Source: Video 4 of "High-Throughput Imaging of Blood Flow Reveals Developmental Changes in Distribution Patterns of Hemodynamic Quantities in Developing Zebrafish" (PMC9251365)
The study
The authors film red blood cells in many living zebrafish, 2 to 6 days post-fertilization (dpf), and track them to estimate flow speed, vessel diameter, hematocrit, blood viscosity and wall shear stress in trunk vessels.

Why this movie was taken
It is the representative recording for 5 dpf (fish #33), one of a set with one movie per day. The fish carries gata1:dsRed, which labels red blood cells; vessel walls are not visible. It is anaesthetised with tricaine, embedded on its side in agarose and kept at 27–28°C. Single panel, whole fish, fluorescence stereomicroscope, with vessels at different depths superimposed. The paper aligns images with head left, tail right and dorsal up. The meaning of the black-red-yellow-white colours is not stated; they probably show dsRed brightness. Recorded at 100 frames per second for 1000 frames (about 10 s), played at real speed; this file holds about 300 frames. No clock or scale bar.

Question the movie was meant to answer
How do red blood cells move through the vessels of the fish at this age, and does the movement differ between places or over time?

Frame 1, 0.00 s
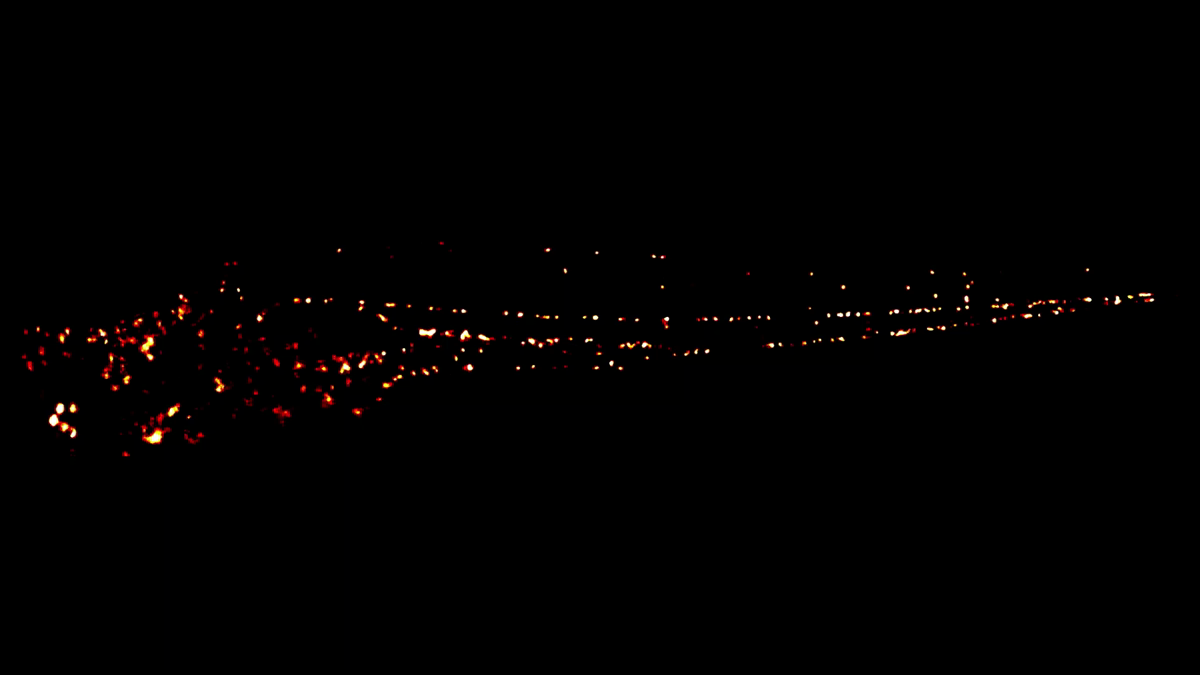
Each bright spot is a red blood cell, or a tight group of them, carrying dsRed under gata1 control, so the cells reveal the otherwise unseen plumbing of a 5 dpf zebrafish. In this closed loop, known from other work, the ventricle pumps blood through the gill arches into the dorsal aorta and on to the tail, where it turns into the caudal vein and returns by the cardinal veins. Intersegmental vessels branch between somites and join a dorsal longitudinal vessel, while other branches supply the gut. The recording asks how red cell movement differs among these vessels and across heartbeats.

The main circuit is already populated: two long files of cells run along the tail and converge near its tip, probably aorta above and vein below. In the trunk, the lower files probably include cardinal and gut vessels. Only scattered cells occupy the dorsal side, a few stacked across the body as if in an intersegmental vessel, so these narrow branches hold few red cells at this instant. Cells crowd the head and anterior viscera, where many vessels overlap; the bright ventral mass in the close-up is probably blood in the heart. Direction, speed and cardiac phase cannot be read from one frame.

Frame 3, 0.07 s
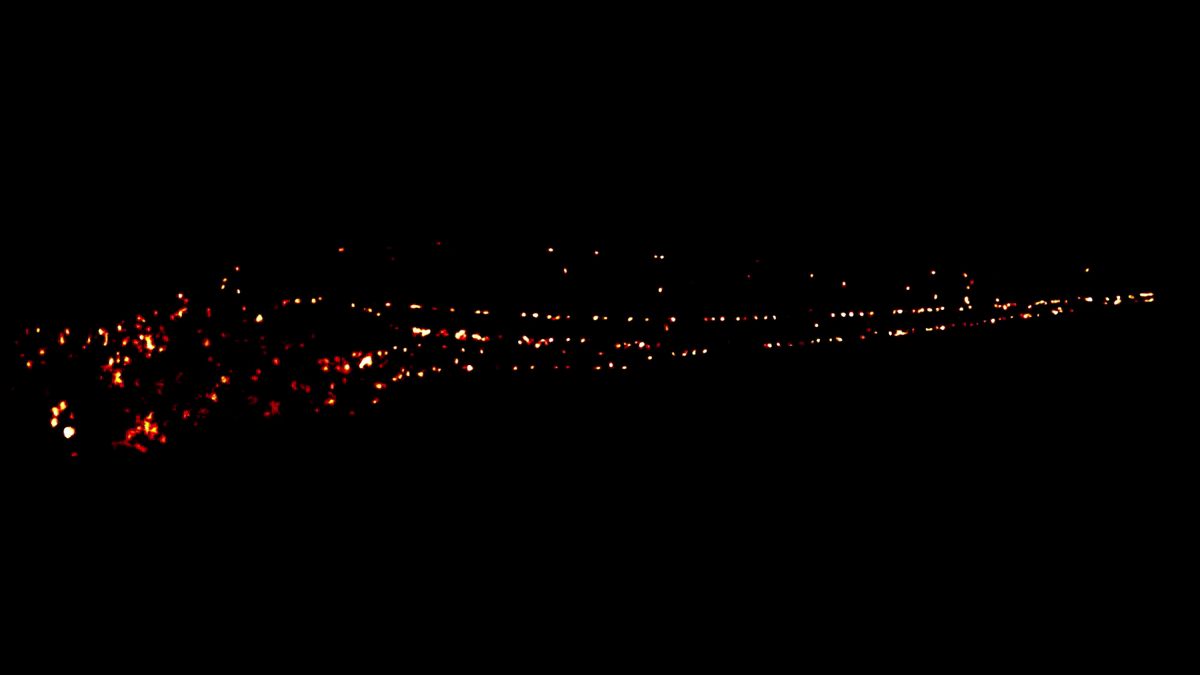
Blood is now circulating in opposite directions along the trunk, confirming the proposed artery and vein. Red cells in the upper file advance tailward, and those in the bright file below it drift headward over a shorter distance. This fits pulsatile ejection into the dorsal aorta and lower-pressure return through the vein. Aortic cells travel farthest in the anterior trunk, progressively less toward the tail, and scarcely at all near the tip. Loss of flow into side branches and damping of the pulse by elastic walls probably both contribute, but 0.07 s cannot separate them. Cells in the thin dorsal vessels barely shift, consistent with higher resistance there.

The foremost stretch of the upper file carries cells headward, so it is probably the cardinal vein rather than aorta.

The ventral blood mass breaks into smaller groups that spread forward while anterior aortic cells quicken, which fits blood leaving the heart through its outflow tract, although the chambers remain unresolved.

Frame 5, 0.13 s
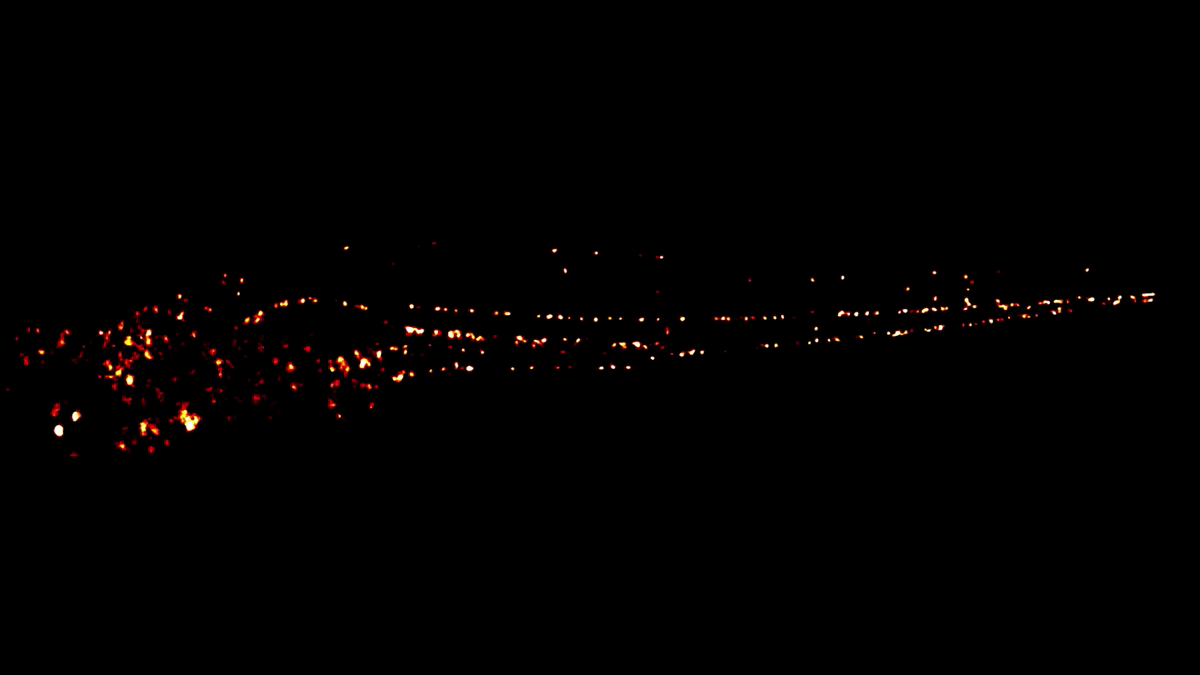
The arterial pulse is fading while venous return continues. Red cells in the dorsal aorta still advance tailward, but those in the mid-trunk cover roughly a third less distance in the second half of this interval than in the first. Anterior aortic cells slow too, though they remain the fastest. Cells in the trunk vein drift headward at a nearly even pace toward the tail, as expected if small vessels and elastic walls have smoothed out the heartbeat, but closer to the heart the venous flow slows. The foremost upper file keeps moving headward, also more slowly, and lines up with that vein, strengthening its cardinal-vein identity. Slowing there probably reflects a filling atrium that can accept less blood.

In the heart region, the earlier mass disperses and red cells gather into a compact, bright group just behind it. This is probably the atrium filling as ventricular ejection wanes, but without visible walls, ventricular filling or blood shifting in depth remains possible.

Several cells in the ventral, probably gut-associated, file are almost stationary, as are those near the tail tip and in most dorsal branches, so the pulse's reach remains uneven.

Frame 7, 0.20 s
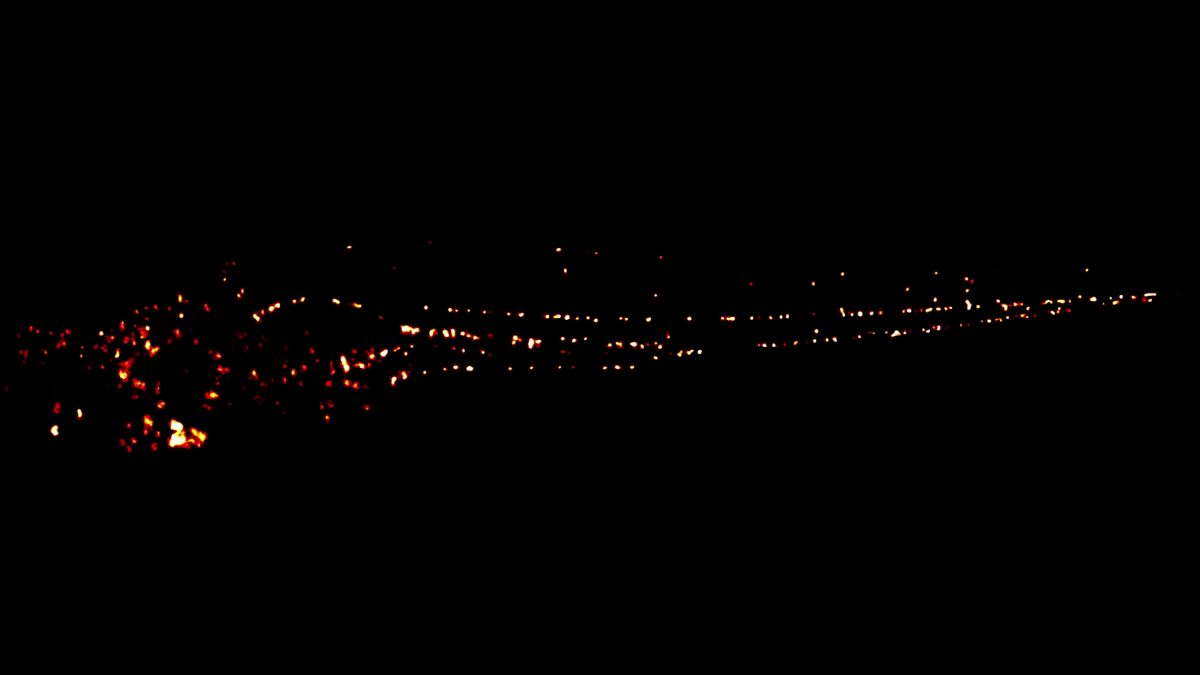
The circulation is in a low-speed phase of the heartbeat, probably ventricular relaxation, yet arterial flow does not stop. Red cells in the dorsal aorta keep moving tailward at a nearly even pace, with only some anterior cells slowing further. Elastic recoil of the aorta and outflow tract probably sustains this drift. The gradient persists: anterior aortic cells travel about twice as far as mid-trunk cells, and those near the tail tip barely move. Cells in the trunk vein still creep headward.

In the heart, the compact dorsal group of red cells shifts ventrally and becomes a larger, brighter pool while the group in front of it stays small. This abrupt transfer, following the slower gathering, fits atrial contraction filling a ventricle that lies below the atrium, although a shift in depth could add brightness.

Small vessels differ among themselves. Two dorsal cells drift slowly tailward, probably in the longitudinal vessel, while neighbours stay put. In the ventral, probably gut-associated, file, the rearmost cells edge tailward while several farther forward hardly move, suggesting overlapping branches or local differences in pressure.

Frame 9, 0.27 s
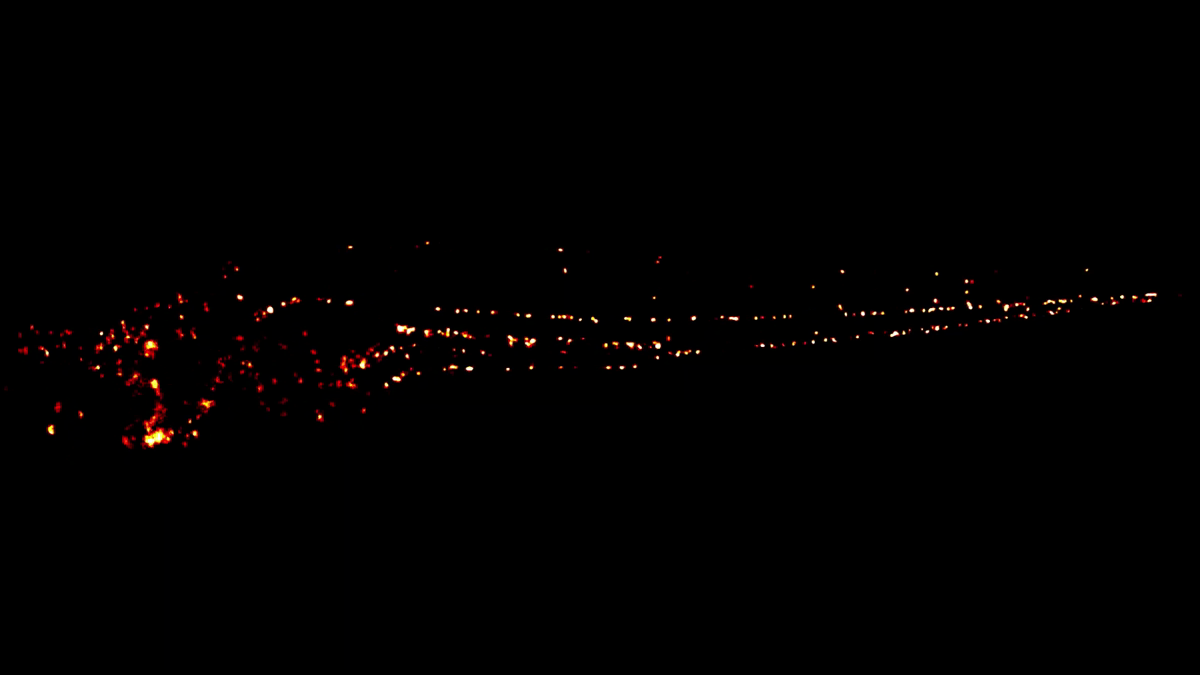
The heart is probably passing from ventricular filling to ejection. Red cells in the ventral pool begin to thin out, then that pool empties while a bright group appears just in front of it. This headward transfer suggests that the ventral pool is the ventricle and that the front group is blood entering the outflow tract. Behind the heart, a cluster descends ventrally toward it along a curved file, probably venous return through a common cardinal vein as the atrium begins to relax. A new string of cells also links the front group with the tissue in front and above; it is probably early outflow toward the gill arches, though returning head blood remains possible since its cells cannot be tracked individually.

No clear new pulse has reached the trunk. Aortic cells still drift tailward, fastest anteriorly, and venous cells creep headward. In the gut-associated file, rear cells move tailward while the foremost move headward, strengthening the case for separate or overlapping branches with different drainage.

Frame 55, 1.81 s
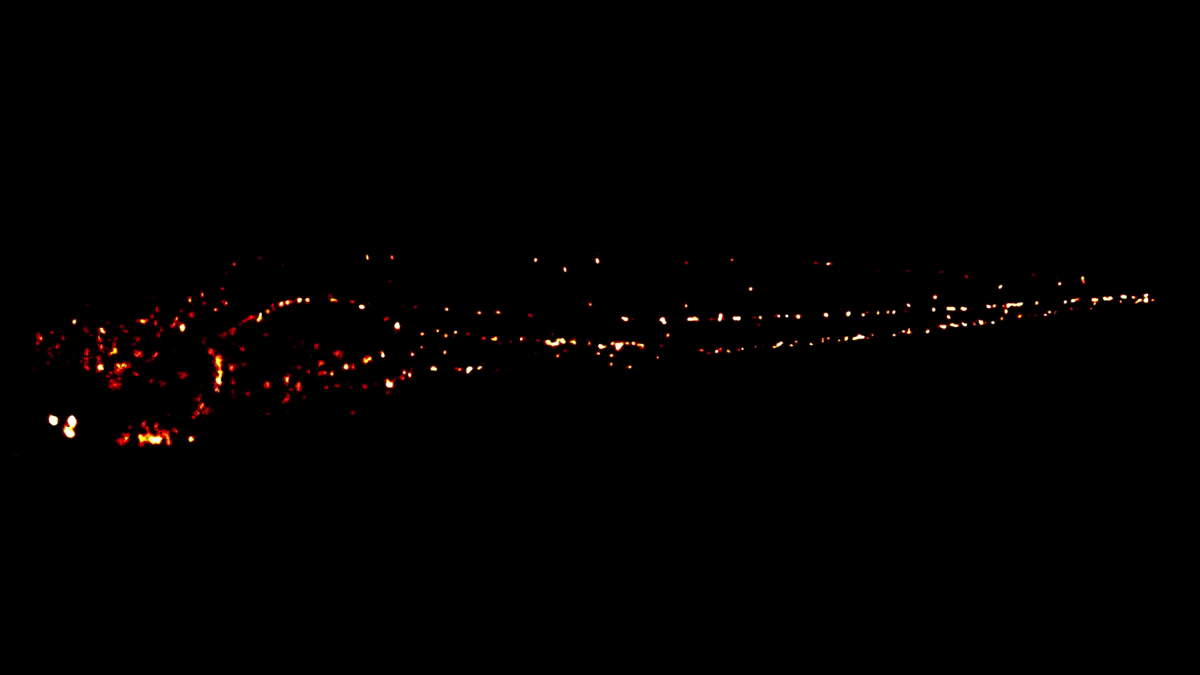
The heart keeps refilling and emptying without visible slowing, while red cells redistribute among the vessels it feeds. In the latest beat, cells gather in the dorsal rear pool, drop together into the ventral one, stay there briefly, then thin out as a group forms just in front. This repeat fits atrium, ventricle and outflow tract in turn. A beat lasts about 0.26 s, or roughly 230 per minute.

Venous return arrives unevenly. A long, dense packet descends toward the heart, probably in the common cardinal vein, and the foremost cardinal file is now more closely packed. Meanwhile the anterior trunk vein has lost its dense group, the rear half of the gut-associated file has almost no cells, and a long cell-poor stretch occupies the trunk aorta. Local hematocrit therefore changes over seconds even with a steady beat, probably because branch points share cells unequally.

Ahead of the heart, one to three bright cells or clusters advance with the arterial pulse, then nearly stall. They ring the centre of the otherwise dark eye, so they probably travel in the hyaloid vessels, which form a basket around the lens at 5 dpf (PMC2169232). The tail loop remains populated, and dorsal branches remain sparse.

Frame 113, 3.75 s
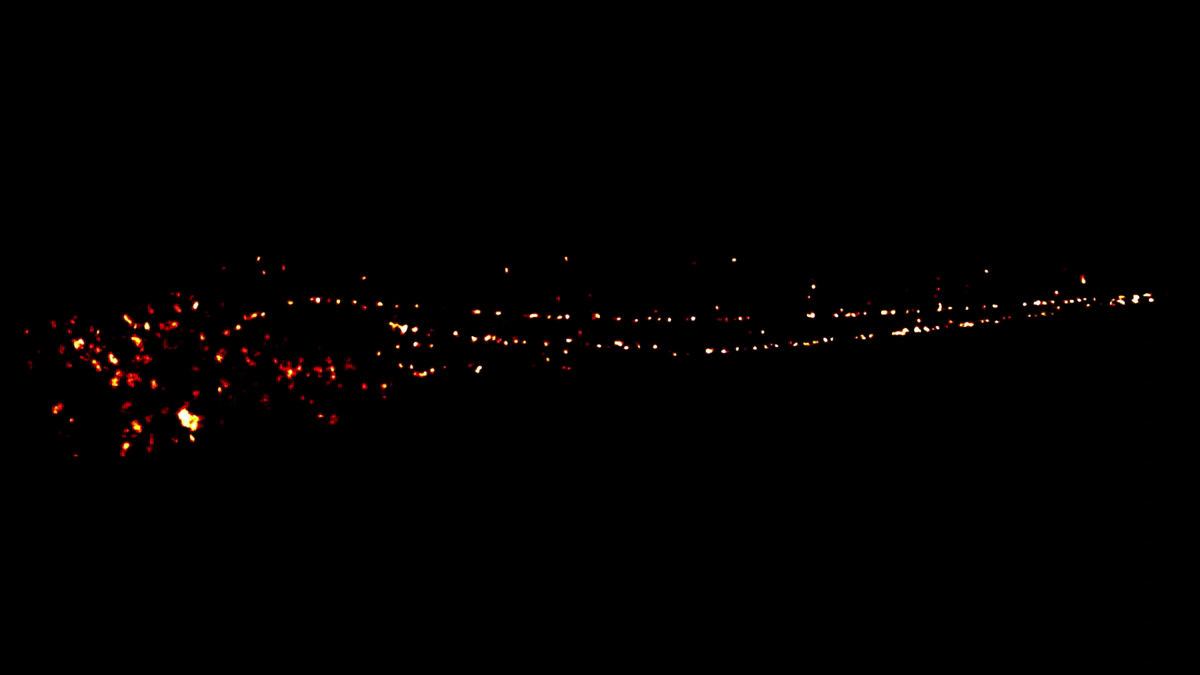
The beat stays steady, at about 0.26 s, while red cells are again redistributed among the vessels. Cells pool in the atrium, drop into the ventricle, scatter forward into the outflow tract and then regroup in the atrium. A second and denser packet descends the common cardinal vein at about 2.5–3.1 s, and the ventricular pool is at its brightest just afterwards, suggesting that venous delivery sets how many cells each beat carries. That vein and the foremost cardinal file have since thinned, whereas the anterior trunk vein holds a new dense group, so venous return travels as passing clusters.

The cell-poor aortic stretch has moved tailward into the front of the tail, as expected of a plasma-rich segment carried by flow. In the anterior viscera, a cluster advances tailward as the outflow tract clears, probably driven by the arterial pulse. The bright cells in the eye also clear then, so their stall was temporary.

Dorsal branches remain sparse and slow. Near the tail tip, different cells climb the last intersegmental vessel, each taking about 2 s, so this is slow flow rather than a stall. In one mid-trunk branch, by contrast, a single cell sits still until about 2.5 s, shifts dorsally and halts again.

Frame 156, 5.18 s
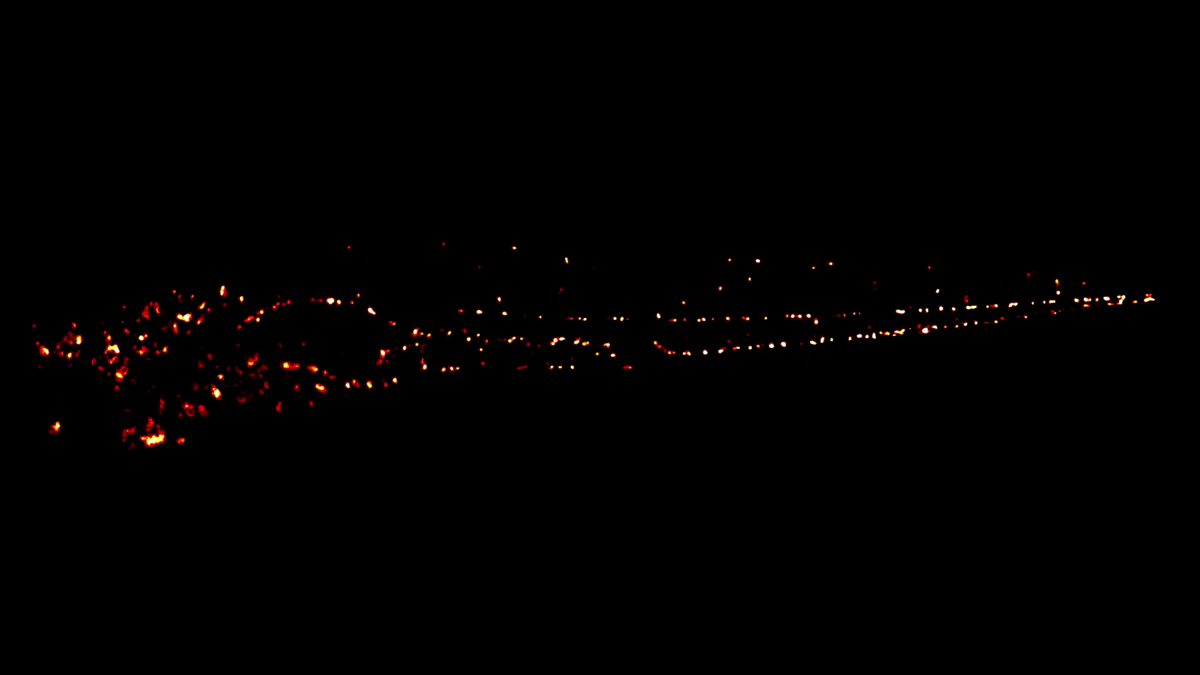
The heart keeps its rhythm while cell-poor stretches of blood travel through the main vessels. Over the latest beat, again about 0.26 s, red cells scatter from the outflow tract while the atrium refills, drop into the ventricle, then reappear as a group in the outflow tract. Aortic cells make most of their advance during that scattering and atrial refilling, as expected just after ventricular ejection.

Gaps now interrupt both aorta and vein in the mid-trunk, where they lie almost opposite each other. The aortic gap drifts tailward and the venous gap headward, so these are probably plasma-rich stretches carried by flow rather than blockages. The earlier aortic gap has narrowed and moved farther down the tail, while another sparse stretch is entering the front of the aorta.

Branch supply has shifted too: the rear gut-associated file has regained cells, a spaced file now runs through the anterior viscera, and the anterior trunk vein has lost its dense group. One dorsal cell above the mid-trunk has not moved since 3.75 s, suggesting a stalled cell, although fixed fluorescence is hard to square with its earlier dorsal shift.

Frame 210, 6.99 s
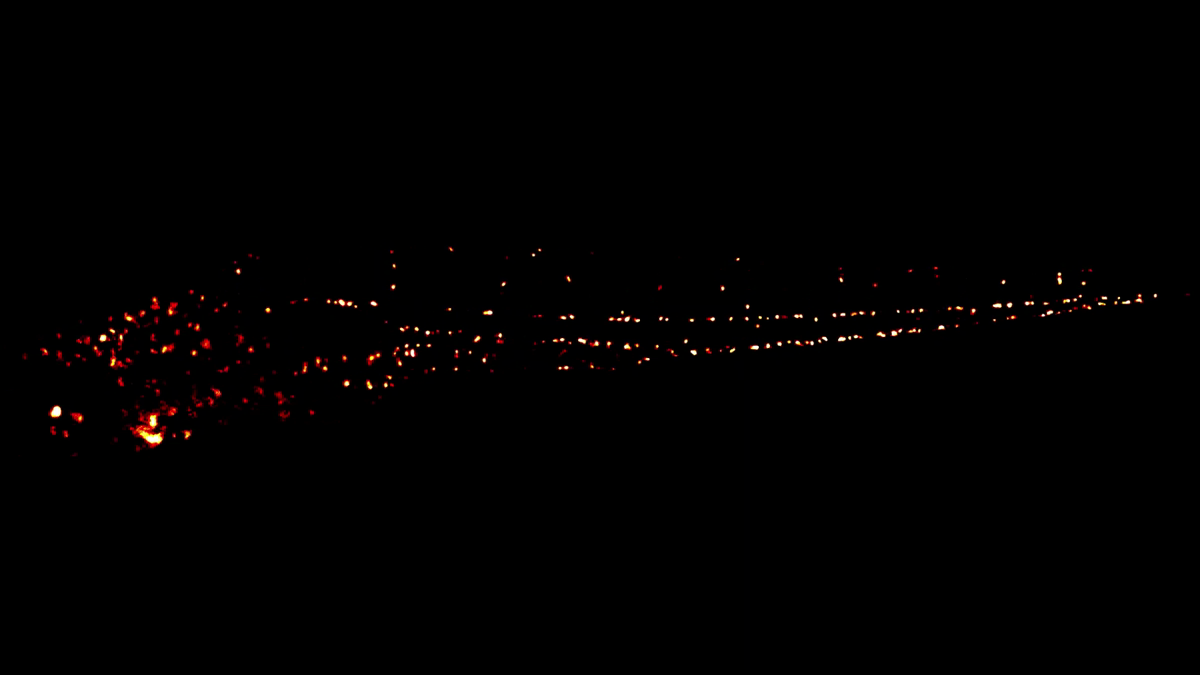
The circulation is rhythmic but still uneven: the heart keeps its beat of about 0.26 s, while different branches receive red cells. In the latest beat, cells scatter from the outflow tract, build a pool in the atrium, drop into the ventricle as a larger mass, then regroup in front as it ejects. The densest packet so far descends the common cardinal vein at about 5.8–6.5 s, and the ventricular pool is again unusually bright by 6.7 s, strengthening the link between venous delivery and cell load.

An unusually large cluster occupies the eye's hyaloid vessels at the start of this beat, breaks up during the arterial pulse, and leaves slowly drifting remnants.

The mid-trunk aortic gap has moved on, and the venous one has travelled headward, supporting passing plasma-rich stretches rather than blockages. Sparse stretches now lie farther headward in aorta, vein and gut-associated file; the aortic one is probably new, since aortic flow runs tailward.

Red cells now stack across the body in several places, probably within intersegmental vessels, but barely advance during the beat. The stalled mid-trunk cell has started to descend, so it was not fixed fluorescence. Near the tail tip, cells climb the last branch while others descend its neighbour, as in paired arterial and venous segments.

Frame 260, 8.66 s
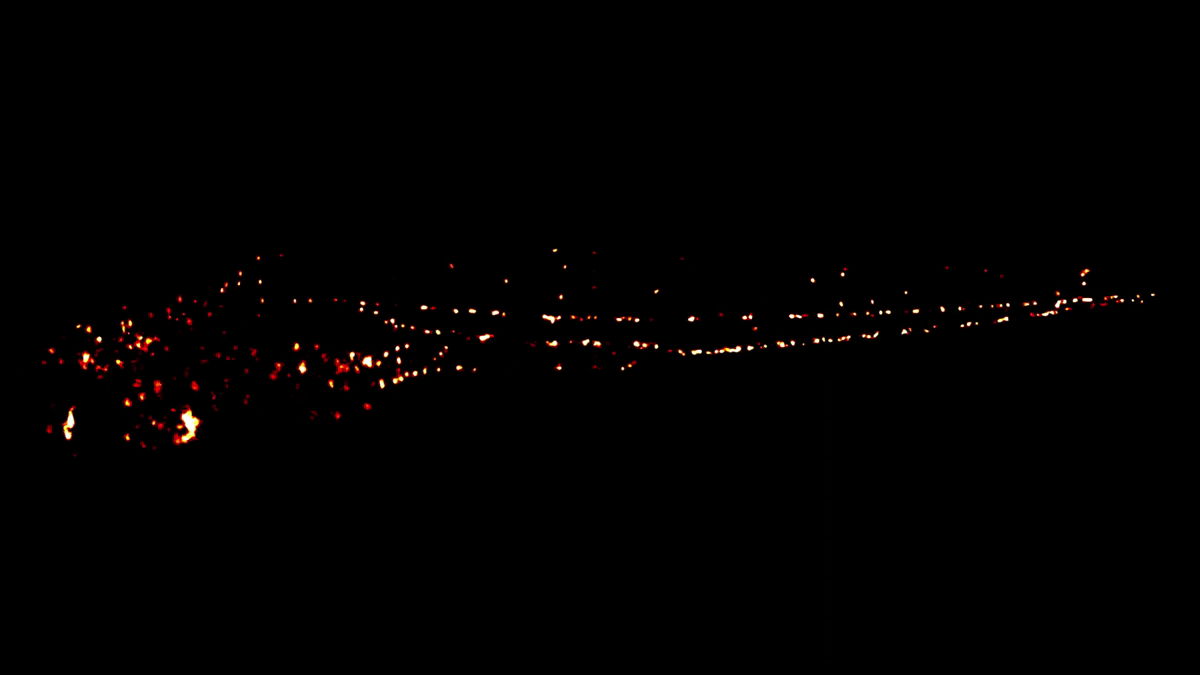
The heart keeps its beat of about 0.26 s while the red cell load varies among branches. Red cells gather ventrally as one large, two-lobed mass, then disperse forward, probably as the ventricle ejects. The atrial group starts forming while the outflow tract empties, fed by a packet descending the presumed common cardinal vein, and finally stretches ventrally as transfer begins. The hyaloid vessels of the eye hold three or four bright cells or clusters that dwindle to one elongated group after the pulse, so their slow cells clear again.

The front gut-associated file and nearby viscera are well stocked, whereas the aorta is sparse in mid-trunk. The group stacked in the next-to-last branch of the tail has descended out of it, and new cells are climbing the last branch, so both carry slow flow. In the mid-trunk branch, the once-stalled cell has moved ventrally and halted again.

Gaps in aorta and vein lie near where gaps lay at 6.99 s, but the earlier ones have been carried away in opposite directions and these are new arrivals. Plasma-rich stretches therefore recur, and their alignment is probably coincidence.

